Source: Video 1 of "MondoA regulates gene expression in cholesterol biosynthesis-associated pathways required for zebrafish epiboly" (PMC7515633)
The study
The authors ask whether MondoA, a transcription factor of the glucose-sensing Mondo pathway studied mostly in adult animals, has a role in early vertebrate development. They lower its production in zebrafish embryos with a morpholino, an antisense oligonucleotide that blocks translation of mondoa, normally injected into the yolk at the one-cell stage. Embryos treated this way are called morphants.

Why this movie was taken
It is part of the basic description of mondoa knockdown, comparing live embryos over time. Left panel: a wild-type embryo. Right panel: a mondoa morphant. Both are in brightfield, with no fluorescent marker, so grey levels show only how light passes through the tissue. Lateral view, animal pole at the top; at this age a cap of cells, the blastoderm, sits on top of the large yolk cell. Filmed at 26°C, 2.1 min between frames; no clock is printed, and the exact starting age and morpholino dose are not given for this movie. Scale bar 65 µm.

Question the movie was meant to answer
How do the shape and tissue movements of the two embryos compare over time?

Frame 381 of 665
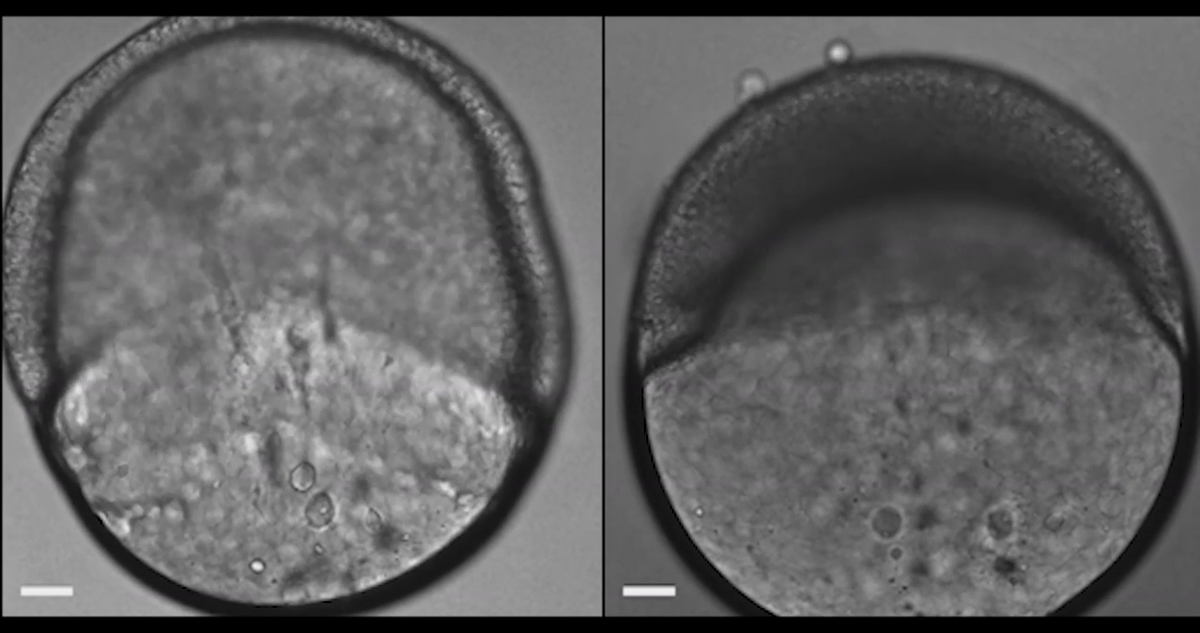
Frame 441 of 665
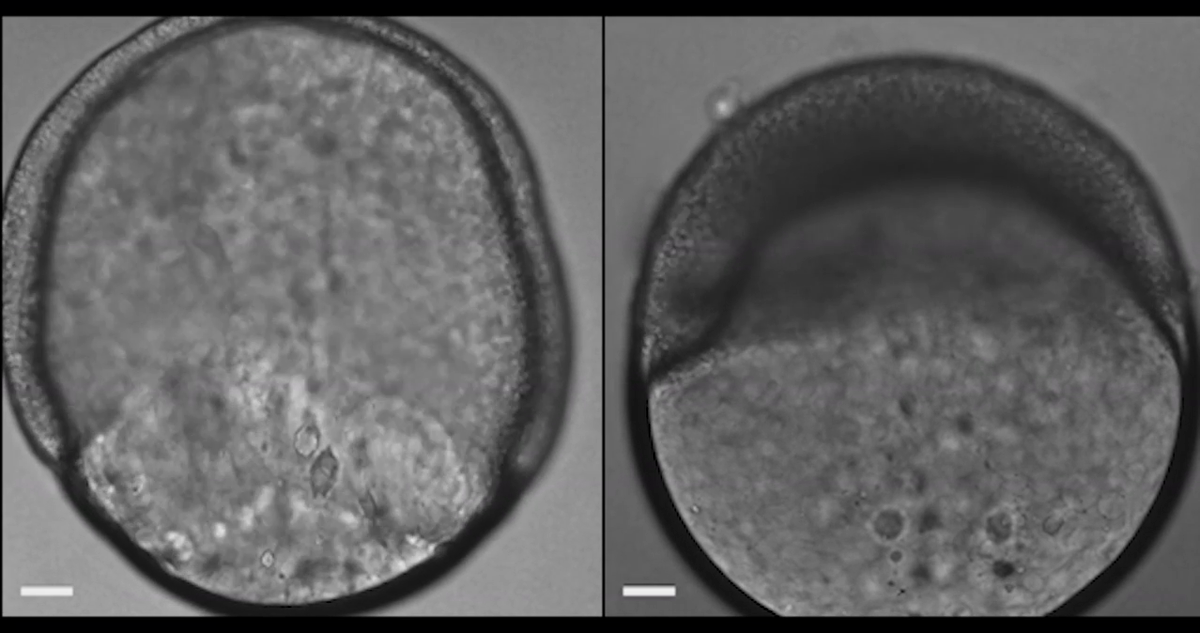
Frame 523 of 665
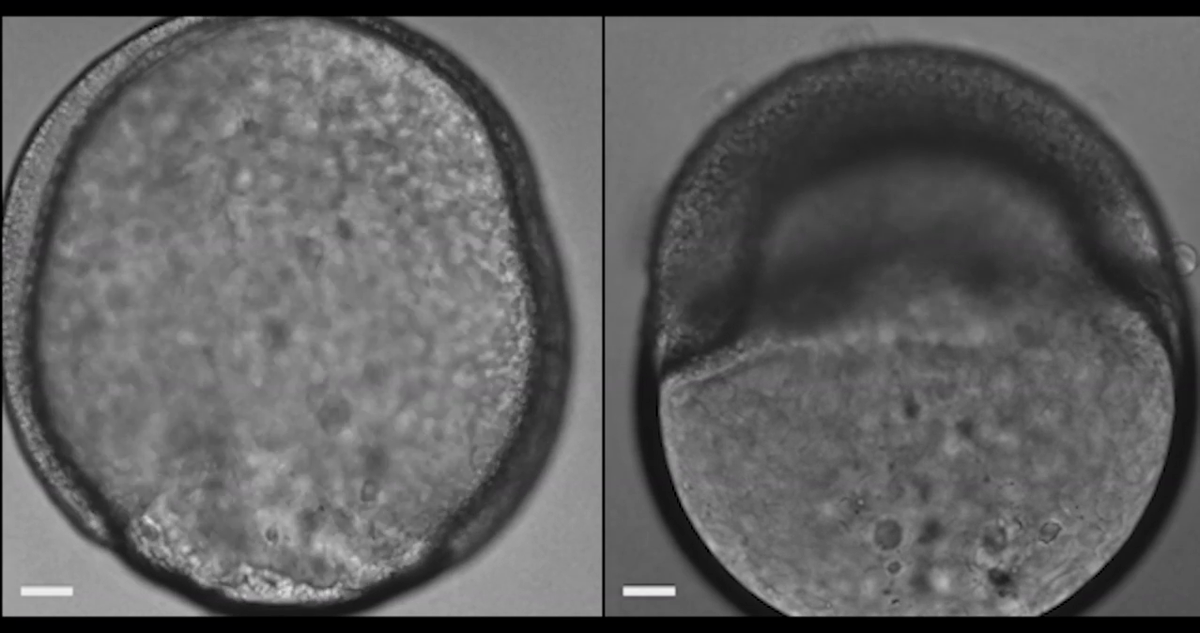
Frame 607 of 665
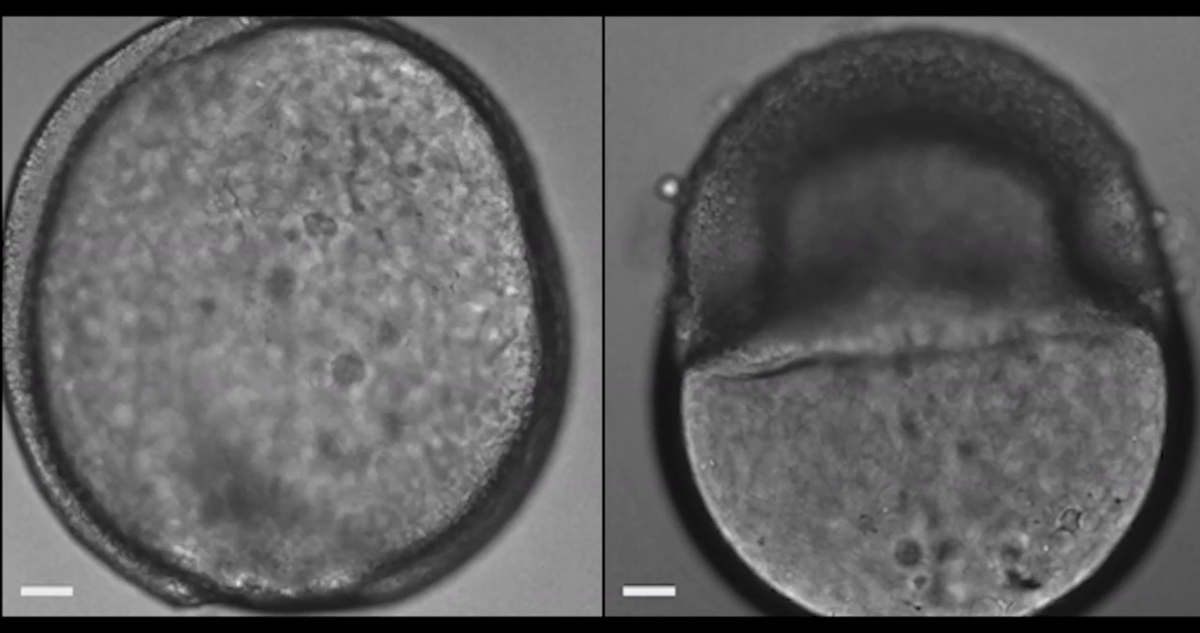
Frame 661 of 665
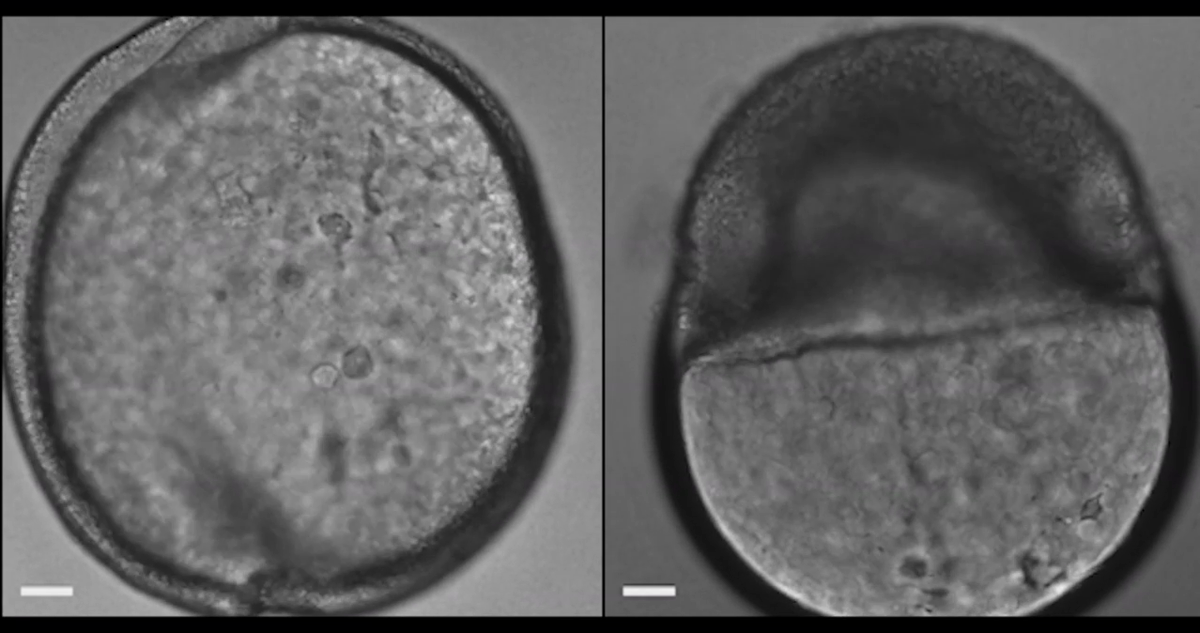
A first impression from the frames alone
The stalled morphant rim constricts into a crease without moving vegetally. Seen: the morphant hardly spreads. Late on, its rim narrows by roughly 40-45 µm, partly in an abrupt step, and a crease crosses the near side while the animal part rises and the vegetal yolk stays outside the tissue. In the same period the wild type encloses its yolk. Known: in normal epiboly the actomyosin band in the yolk syncytial layer shortens productively only past the equator, and early contraction after nrz knockdown squeezes the embryo. Inference: contractility may persist or start on a developmental clock while deep-cell spreading fails, so MondoA loss would not simply slow everything. Actomyosin is not visible here.

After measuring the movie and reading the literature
Stalled morphant narrows after two brief rim twitches
In one filmed fish embryo lacking the glucose-sensing factor MondoA, the tissue stops spreading over the yolk, its rim jerks inward twice and relaxes, and hours later the whole egg narrows and creases; the cause was not tested and similar squeezed shapes are known from other embryos with a faulty yolk cell.

In zebrafish epiboly the cell cap spreads over the yolk, pulled by the yolk cell at its margin. The one morphant in Video 1 barely spreads. Does its rim nevertheless constrict?

What is missing comes first. Brightfield cannot show myosin, calcium, tension or 3D shape, and the only other whole-embryo morphant filmed (video 2, 0 of 1) shows neither twitch nor step. That negative is weak, because only nuclei are labelled and no positive control was run there. Mechanism is therefore untested.

The film holds about 178 real images, roughly 6.2 h. The morphant does narrow: yolk width just below the rim falls from 683 um at frame 523 to 645 at 597 and recovers to 652. That is 31-38 um, less than the reader's 40-45. It is not a rim event. Yolk well below the rim loses as much (33 um), the fitted yolk circle shrinks as a whole, and the abrupt step at 579-597 moves the left side inward at all heights while the right stays put. The slow early loss also occurs in the wild type. The wild-type panel is steady at the step, so it is no splice. The crease and rising apex are real, though texture motion suggests that tilt helps to straighten the crease.

The better hint of contractility lies earlier and was missed. At frames 291-297 and again at 337 the rim jerks inward, by about 20 and 9 um in width, and largely relaxes within about two intervals. A reversal score picks out exactly these two events in the morphant (z 18-20). None was found in the paired wild type, where an injected twitch was detectable, with falling sensitivity late. The first is strongest at the left rim and fades vegetally. Active marginal contraction, and any link to the later narrowing, are inferences.

The paper describes Video 1 as delayed epiboly and explains it by unstable yolk microtubules. Its Figure 2 stills already show pinched morphants. It reports surface cells and yolk nuclei ahead of the deep cells, so the stalled rim is probably the deep-cell edge (inference).

The shape is known. rab5ab yolk morphants arrest, elongate and constrict ahead of the surface layer, but with reduced contractility, which argues against reading squeeze as strong contraction. betty boop mutants shimmy, constrict and burst; nrz loss squeezes the embryo. What is left as new is this shape with two recovering twitches in one mondoa morphant. I give persistent marginal contraction about 50%, tilt 25%, a failing embryo 20%. Calcium and myosin imaging at 10 s intervals in several morphants and mismatch siblings would decide.

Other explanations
1. Tilt, rotation or passive one-sided shift, about 25% as main cause and likely a contributor. FOR: in 523-579 near-face yolk texture moves down 8-14 px at the centre while edges move up 1-7 px; the 579-597 step is one-sided and at all heights. Tilt would straighten the near rim into a line. AGAINST: tilt of a near-spherical yolk should not shrink its fitted radius by 6% and does not explain transient indentation. Not excluded, since there is no 3D view.
2. Failing or dying embryo, with yolk collapse, about 20%. FOR: the video 7 morphant is dark with scattered nuclei by 12.9 hpf; high-dose rab5ab morphants burst after arrest. AGAINST: no visible leak up to frame 661.
3. Morpholino toxicity or mounting pressure, about 5%. Mismatch, p53 and mRNA-rescue controls exist for the epiboly delay, not for narrowing or twitches; the brightfield control here is an uninjected-type wild type, not a mismatch embryo.
4. Splice or display artefact: excluded for the step and unlikely for the twitches, which span successive images and are local.

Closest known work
NEAREST, PMC8585776 (opened by passages), rab5ab yolk morphants. SAME: dose-dependent arrest, loss of round shape with animal-ward elongation, constriction at the yolk surface ahead of the EVL margin, high-dose bursting. DIFFERS: endocytosis gene with reduced measured yolk contractility; marginal endocytosis looks normal in mondoa morphants.
PMC2652113 (opened), betty boop/MAPKAPK2. SAME: periodic abnormal shimmying of the blastoderm, then constriction at the equator; excess calcium. DIFFERS: yolk bursts at 50% epiboly; here twitches relax and narrowing takes hours.
PMC4632309 (opened), review: nrz loss causes premature ring contraction that squeezes the embryo; calcium waves run round the normal margin.
Seen in search only, not opened: PMC12912265 (Camsap2a), PMC3008747 (cofilin 1).
LEFT AS NEW: only the occurrence in a mondoa morphant, and that two twitches recovered without bursting, in one embryo.

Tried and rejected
Frame numbers as time: frames are duplicates. Outer-edge detection in a check failed on the left (panel divider) and was redone; circle fits are poorer in the twitch images (residual 1.3 and 1.0 px), so row widths were used there. Block matching is unreliable in the dark blastoderm. Wild-type single-image width spikes are not reversals. Absence of twitches in the wild type is only partly tested: injected twitches gave ratio 1.64, 1.39, 1.23, 1.06 at images 40, 79, 100, 130 (wild-type median 0.63, maximum 0.70), using an injected size near the measured one. No such positive control was run on video 2, so its negative is weak. Video 5 reversal test invalid, half its frames duplicate.

